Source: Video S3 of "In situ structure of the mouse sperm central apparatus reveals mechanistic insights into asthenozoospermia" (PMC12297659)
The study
The authors use cryo-electron tomography to model the central apparatus, the central pair of microtubules and attached proteins inside the mouse sperm tail. They also study Cfap47-knockout mice and infertile men carrying variants in CFAP47, one of the proteins of this structure.

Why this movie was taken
It is cited with the semen analysis of Patient 1, a 31-year-old man with an X-chromosome microdeletion that removes exons 28 to 62 of CFAP47. Fresh human semen, liquefied at 37 °C for 30 min, was examined for sperm motility with a computer-aided sperm analysis system. The image is greyscale light microscopy with no fluorescent marker described. There are two fields side by side, separated by a dashed white line in the first frame. They are probably a normal control and Patient 1, but the caption available does not say so or say which side is which. No clock or scale bar is visible in the frames checked; frame interval and scale are not given.

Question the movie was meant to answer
How do the sperm move in each field, and does their movement differ between the two?

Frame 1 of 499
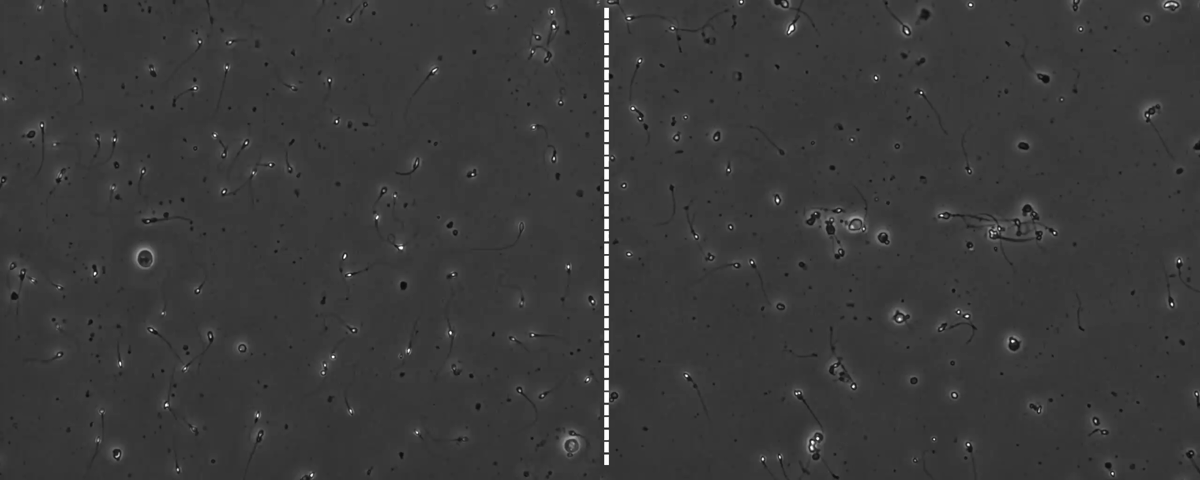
Human sperm in liquefied semen are being tested for their ability to swim, which depends on a travelling bend in the flagellum. Each sperm has a compact head carrying the paternal DNA, a mitochondria-wrapped midpiece and a long tail built around nine doublet microtubules and a central pair. Dynein motors slide neighbouring doublets using ATP. In other cilia and sperm, the central apparatus, acting through the radial spokes, helps coordinate which dyneins are active so that sliding becomes a regular beat. CFAP47 belongs to that apparatus, and because its gene is X-linked, a man with the deletion has no second copy to compensate. The experiment asks whether losing much of CFAP47 compromises swimming.

Sperm in both fields have bright, refractile heads and visible tails, so flagella have at least been assembled. In the left field, sperm are more numerous, and several in the close-up hold hooked or sweeping bends, as a beating tail would. The right field has fewer sperm, many with straighter tails, plus round cells and a tangled cluster of sperm and debris. A bent tail can still be immotile and a straight one can be caught mid-beat, so this frame establishes neither motility nor which field is the patient's.

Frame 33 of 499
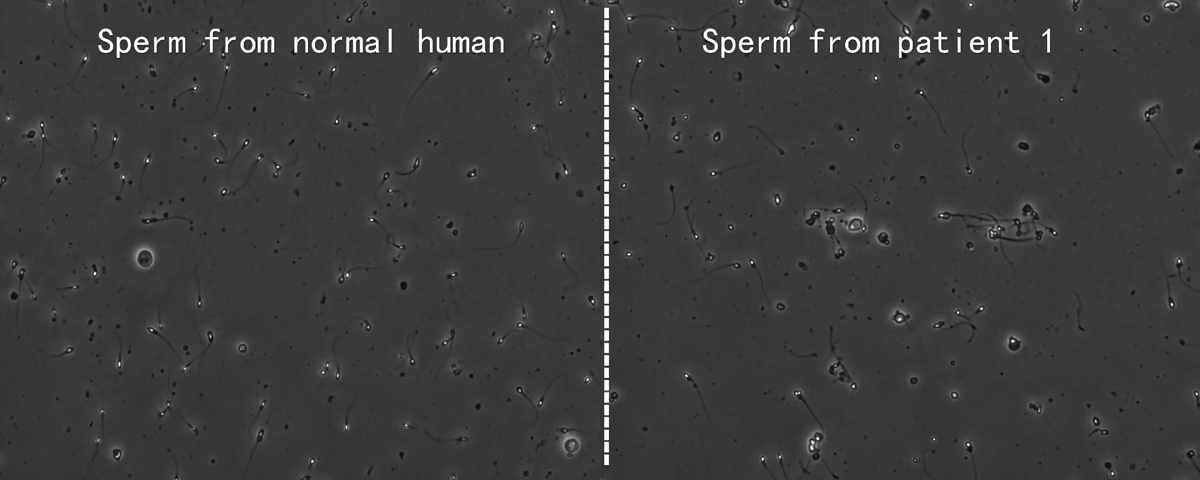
Control sperm are turning ATP-driven dynein sliding into propulsion, while nearly all of the patient's sperm stay put. Labels now identify the left field as the normal donor and the right as Patient 1. In the control, several heads advance or turn as their tails change curvature; one passes its neighbour with its flagellum curving behind it. The round cells and debris around them hold position, so these displacements are active swimming rather than fluid drift. Not every control sperm is motile: one with a strongly hooked tail keeps the same shape throughout, so its bend is not evidence of beating, as I had suggested for such bends earlier.

In the patient's field, two sperm make clear headfirst runs of about two head lengths or more. One is among those nearest the control field, its tail trailing; the other leaves the small group below the large tangle. All the rest keep both position and tail shape. Probably, without intact CFAP47, the central apparatus coordinates dynein poorly, so sliding seldom becomes a propagating bend. Cell death or low ATP could look the same, and this movie has no test for either.

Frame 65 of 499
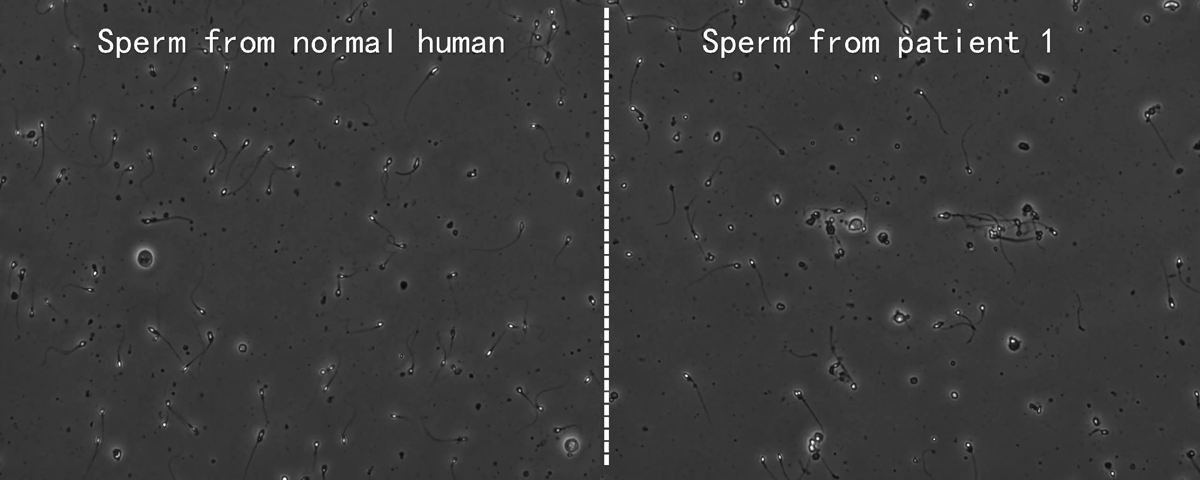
Control sperm keep renewing their tail bends and gaining ground. One flagellum goes from an arch through an S-shaped wave to nearly straight while its head creeps forward, and another sperm advances headfirst with its tail trailing, past debris that stays fixed. Changing curvature together with displacement is what a travelling bend should produce, as dynein activity switches among doublets. Speeds vary: several sperm beat but gain little distance, and the large-headed hooked sperm remains rigid, so even this semen holds a mixture.

Most of the patient's sperm remain in place with unchanged tails. The exception nearest the control field veers from its earlier heading and travels about two head lengths headfirst, its tail passing through successive bends behind it. The one below the large tangle gains about a head length more. A head that advances while its trailing tail rebends is not pivoting about an attached point, so dynein in these two flagella must still be generating bends. The still majority could include dead cells.

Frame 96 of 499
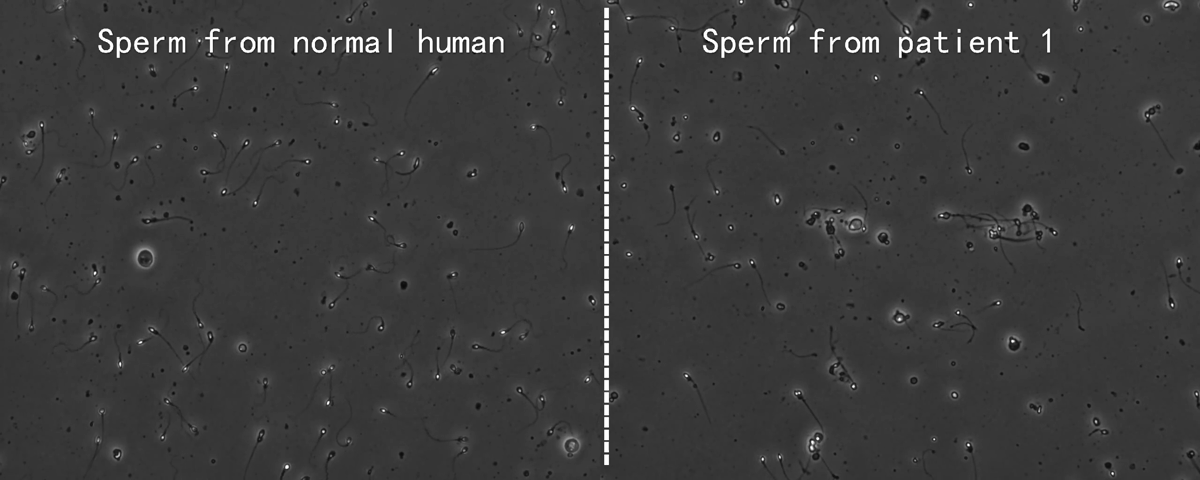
Control sperm are still propelling and steering themselves with renewed bends, and much of what each head does is recoil superimposed on travel. One flagellum reverses its arch from one side of the head to the other and ends hooked; the head swings aside and back, yet by the end it has gained about two head lengths, much as its neighbours have. A nearby sperm swings its tail and turns to a new heading, then edges forward. Such a turn probably reflects asymmetric bending, though rolling or contact with the surface could contribute. Others advance headfirst, while the large-headed hooked sperm stays rigid.

Most patient sperm keep both position and tail shape, but the two exceptions go on swimming. The one below the large tangle moves about two head lengths clear of its group while a neighbour there stays put, which argues against simple pivoting or drift. The one toward the control field covers the same distance while its heading turns further to the same side. Residual dynein-driven motility is therefore present in both. The defect looks severe but incomplete.

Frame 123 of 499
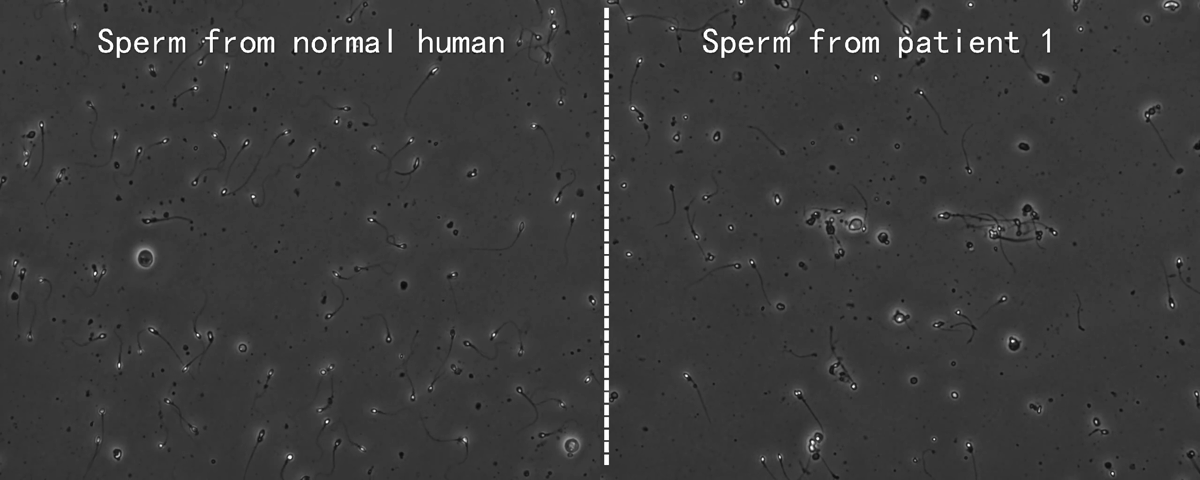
Control sperm are cycling their flagellar bends, and most of those beating turn the strokes into steady headway. One near the middle of the control field unrolls its arched tail to nearly straight, then arches it again in the same direction while its head creeps forward. Control heads that keep a regular rhythm swing to and fro about once every 20 frames, so this return is roughly one beat of a repeating dynein switch. Two roughly parallel sperm keep advancing headfirst, and another moves forward with its head rocking from side to side, as expected when the head recoils against each tail stroke. A sperm whose tail meets a neighbour's in a loop rocks its head but returns almost to its starting point, so it is probably tethered.

In the patient's field, the sperm below the tangle moves nearly two head lengths farther along the same course, favouring self-propulsion over random jostling. Toward the control field, the other active sperm bends its formerly straighter tail and covers a similar distance. Each keeps pace with a typical control swimmer over this interval, so their dyneins still yield real thrust. The other patient sperm remain still.

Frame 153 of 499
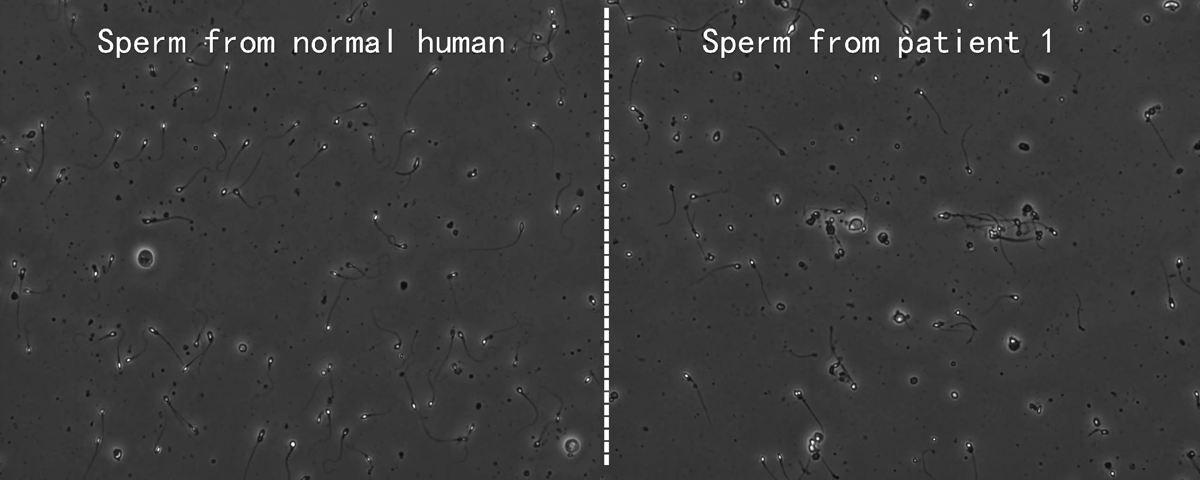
Control sperm are now steering as well as advancing. One on the side farthest from the patient's field curls its tail over its head, then swings through roughly a right angle and swims off with the tail trailing. Another turns and runs on along its new heading. Such turns probably come from bends stronger on one side of the beat. A third rocks its head while its tail swings from side to side, yet keeps gaining ground, so alternating bends add up to thrust. Several neighbours hold position and shape, which argues against drift.

In the patient's field, the sperm below the tangle has again moved the same way, and the one toward the control field shifts headfirst while its tail swings behind it. Each covers about two head lengths, which is what a typical control swimmer covers in the same interval. Residual dynein-driven beating can evidently propel a few patient sperm at ordinary pace. The clearest defect is how few move, though some still sperm could be dead.

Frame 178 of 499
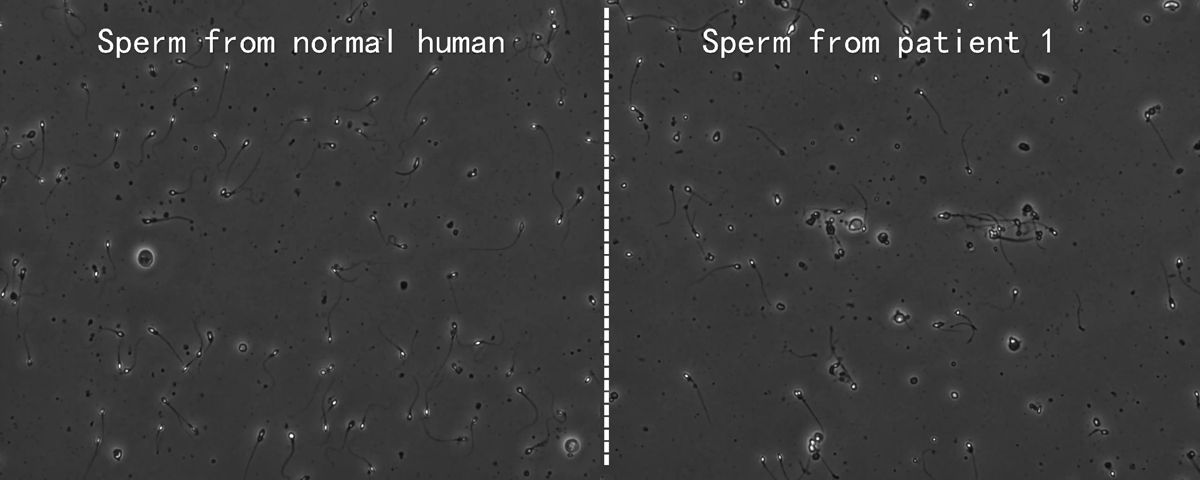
Control sperm keep converting alternating flagellar bends into headway. Beside the large round cell, one advances about two head lengths while its tail passes through opposite curves and trails behind. Another swings its head down and back up as its arched tail is re-formed, yet still edges forward. This head yaw is expected because a tail pushing sideways turns the head the other way, and only part of each stroke becomes thrust. A third sperm swims up against a motionless neighbour, whose head barely moves on contact, so that neighbour may be stuck to the chamber surface.

In the patient's field, the sperm below the tangle swings its tail from sideways to roughly beneath its head as the head points more toward the tangle. It slows, gaining about a head length, but does not stop. Much of this swing is probably the head recoil of an ordinary beat. The one toward the control field keeps turning the same way as it advances between one and two head lengths, so its path is bending into an arc. Both flagella retain working dyneins, while every other patient sperm remains still.

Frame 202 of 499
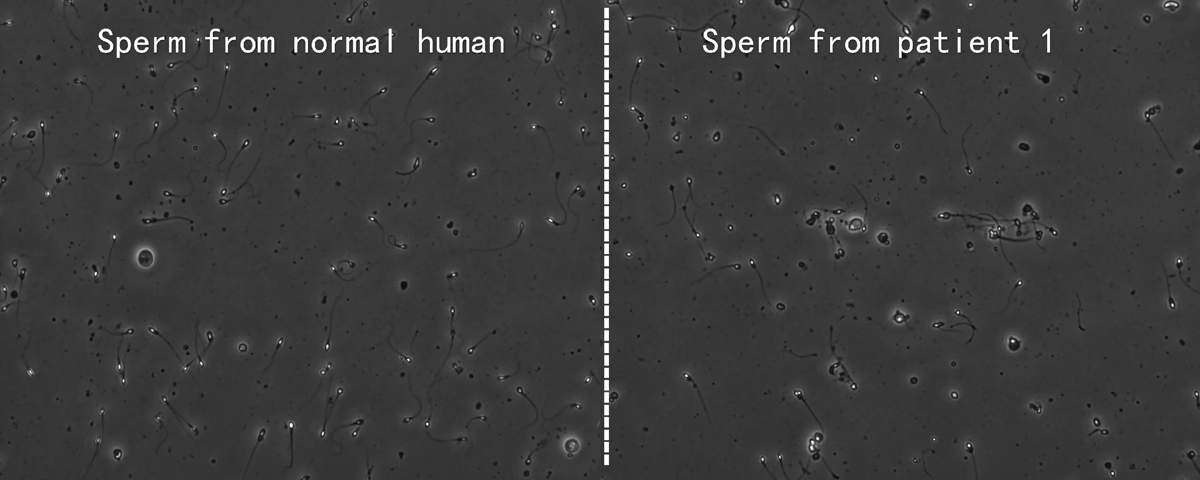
Control sperm keep turning renewed flagellar bends into forward travel, and contact with a neighbour need not stop them. The one I described meeting a motionless sperm now draws steadily away, opening a gap of more than a head length while the neighbour stays put, so the two were not stuck together. Near the round cell closest to the patient's field, another unrolls a curled tail and moves off headfirst. A third swings its head through more than a right angle as its tail hooks, which probably reflects a strongly one-sided bend. Of the two roughly parallel swimmers, one keeps its course while the other's head veers aside late in the interval.

In the patient's field, the sperm below the tangle, now pointing more directly at it, advances about another head length headfirst. It has approached the tangle's level throughout, so this is a bend in one continued run. The active sperm toward the control field advances by one to two head lengths and has swung round until it heads almost opposite to its course around frame 96. All the others hold position and shape, so the deficit still lies mainly in how few swim.

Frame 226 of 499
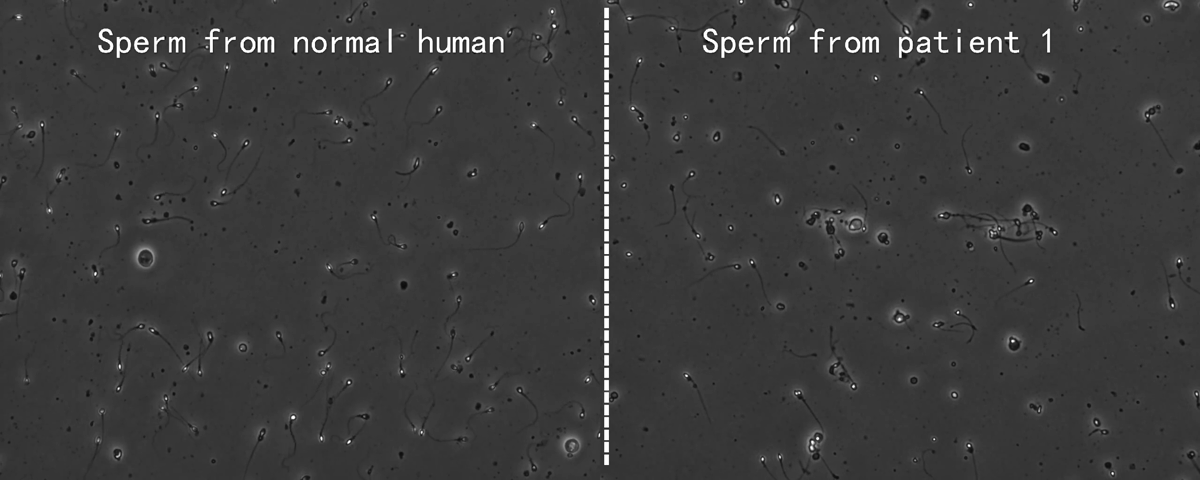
Control sperm are still making headway by re-forming their tail bends, and some now swim into each other's paths. The two roughly parallel swimmers keep advancing while their courses converge until their heads nearly touch. Fluid coupling between nearby beating tails can draw sperm together in other work, but intersecting headings would explain this pair equally well. Beside them, one sperm carries its nearly straight tail through an upright arch and straightens it again, its head swinging with it and gaining only a little ground. The pair joined at the tail loop barely moves, as expected if tethered.

In the patient's field, the active sperm below the tangle swings its tail from beneath its head toward one side and moves about two head lengths outward and toward the tangle's level, back at its usual pace. The brief slowing has passed, so its dyneins keep bending the tail and its overall direction is well sustained. The one nearer the control field again moves about two head lengths headfirst, still curving to the same side. All the others keep position and tail shape, so the low fraction moving persists.

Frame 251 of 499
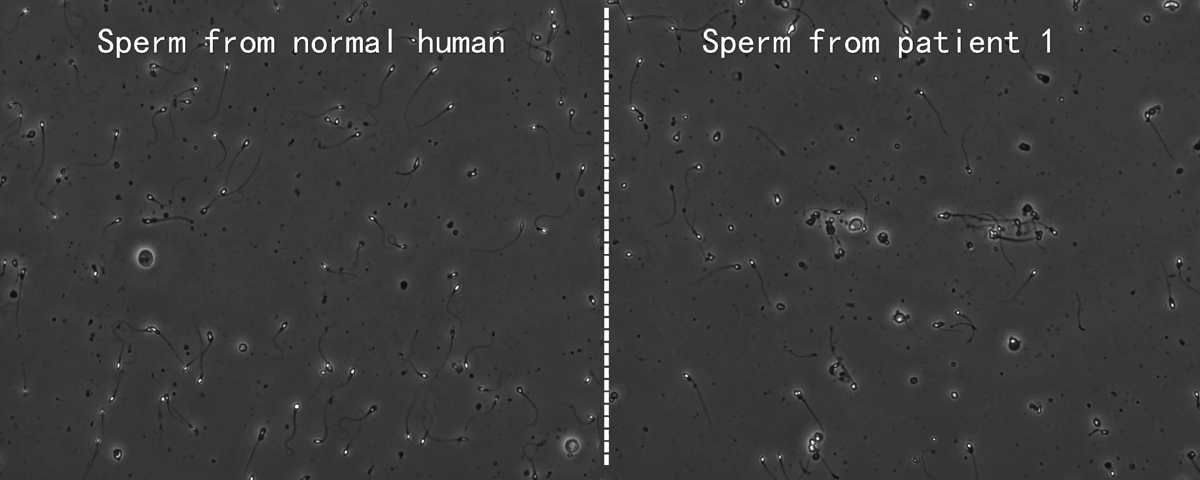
Control sperm keep gaining ground by re-forming their bends, and the two side-by-side swimmers show how much of their apparent course is recoil. Their nearly touching heads swing apart, then close again as their tails rebend, so last note's convergence was probably mainly out-of-step head yaw rather than lasting attraction or intersecting headings. Above them, one sperm advances toward a stationary head while its own head swings to one side and back, its tail passing from an arch through near-straight to an S-shape. Another turns its head through roughly a right angle, travels sideways, then angles onward. A third swims up to two stationary bright heads or particles and stops, although its tail still changes shape, so the stall probably reflects obstruction rather than lost dynein activity.

In the patient's field, the active sperm below the tangle keeps moving headfirst toward it, its tail trailing. The one nearer the control field moves about two head lengths and has turned through most of a full circle since its first frames of curving. Its steady turn to one side probably reflects a lopsided beat. All the others keep position and tail shape.

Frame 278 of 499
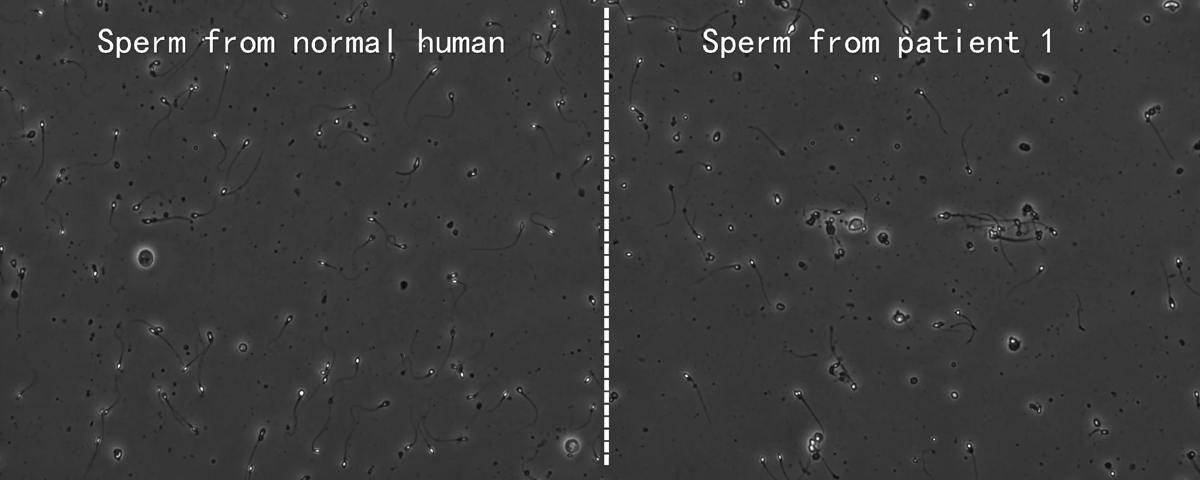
Control sperm keep their flagella beating even when something blocks the head, so stopping here need not mean motor failure. The one I last described nearing a stationary head closes the gap, then stays against it while its tail passes from a gentle curve into a deeper S-shape; the other head barely yields, as expected if it is stuck to the chamber. The sperm stalled at the two bright heads or particles now appears to slip past and emerge beyond them, supporting obstruction as the cause. Several others advance headfirst, some with the head yawing to each side. The sperm in the looped pair again rocks its head and returns near its start, as tethering predicts.

In the patient's field, the active sperm below the tangle continues toward it. The one nearer the control field comes back almost to where it was around frames 33–65, so its many short advances add up to a closed loop about half a sperm length across. Its tail trails along the curve, so it is swimming in a circle rather than swinging from an anchored tail. In other work, sperm circle when the beat is asymmetric and nearly planar [PMC8249298], and mouse sperm do so when they fail to roll [PMC4354980]. The others keep position and shape without a visible beat; unlike the blocked control sperm, they give no sign that obstruction alone holds them.

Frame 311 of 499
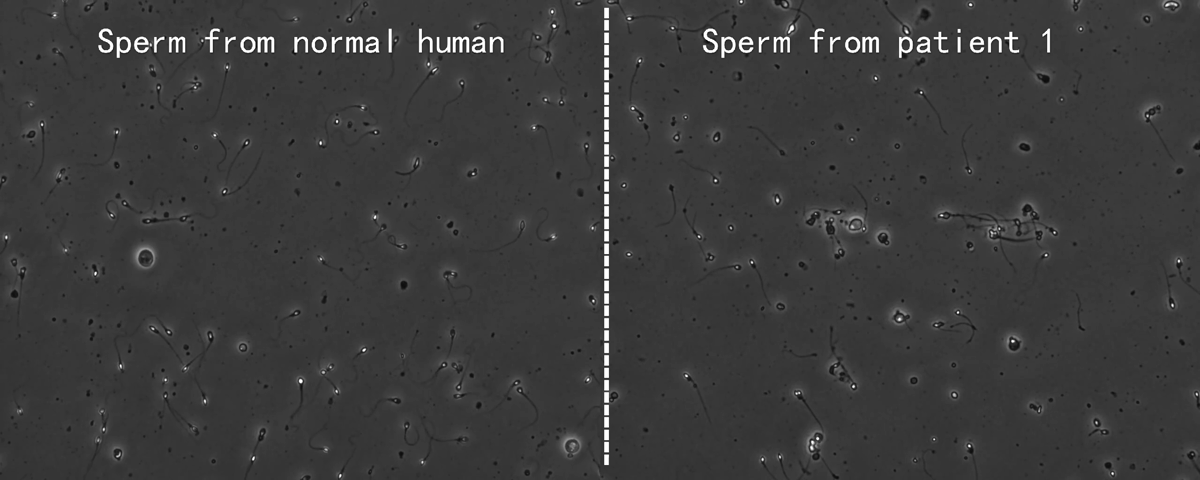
Control sperm keep converting successive tail bends into headway, and the one that slipped past the two bright heads or particles now swims clear of them, firming up obstruction as the cause of its stall. Another passes steadily headfirst while its tail goes through an arch, an S-shape and near-straight, as a travelling bend should produce. A dark-headed sperm swims up against the looped pair, whose bright head rocks and returns near its start. Not all beating propels: the sperm I described pressed against a stationary head is still there, and winds its trailing tail into a deep hook with almost no head travel. Its motor is active, but the head is probably caught.

In the patient's field, the active sperm below the tangle keeps closing on it headfirst at the pace it has held for most of the movie. The one nearer the control field starts a second lap, passing through ground it crossed around frames 33–96. Some retained dynein activity can thus sustain both a long run and a steady circle, but the other patient sperm remain still, without visible beating.

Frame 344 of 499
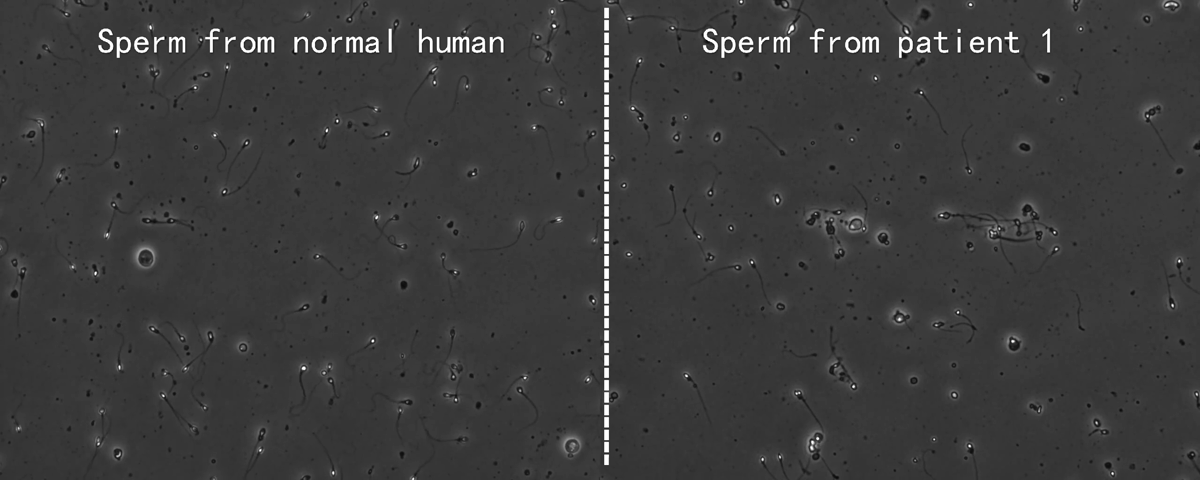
Control sperm are now freeing themselves from obstacles, so several recent stalls were mechanical rather than failures of the motor. The one I described held against a stationary sperm head slides over it and draws steadily away, head first, as its deep hook opens into a trailing tail; a caught head now explains that stall better than one-sided bending. The dark-headed sperm that met the looped pair also moves on, while the pair's bright head again rocks and returns. Another swims past a neighbour whose curved tail never changes shape. Nearest the patient's field, a sperm with a tightly arched tail swings to a new heading and leaves with the tail on its opposite side, probably steered by asymmetric bending.

In the patient's field, the sperm below the tangle makes a diagonal advance of about two head lengths, drawing level with the tangle's outer end, and the one toward the control field moves as far along its second lap. All the others keep position and tail shape, with no sign of the beating that freed blocked control sperm.

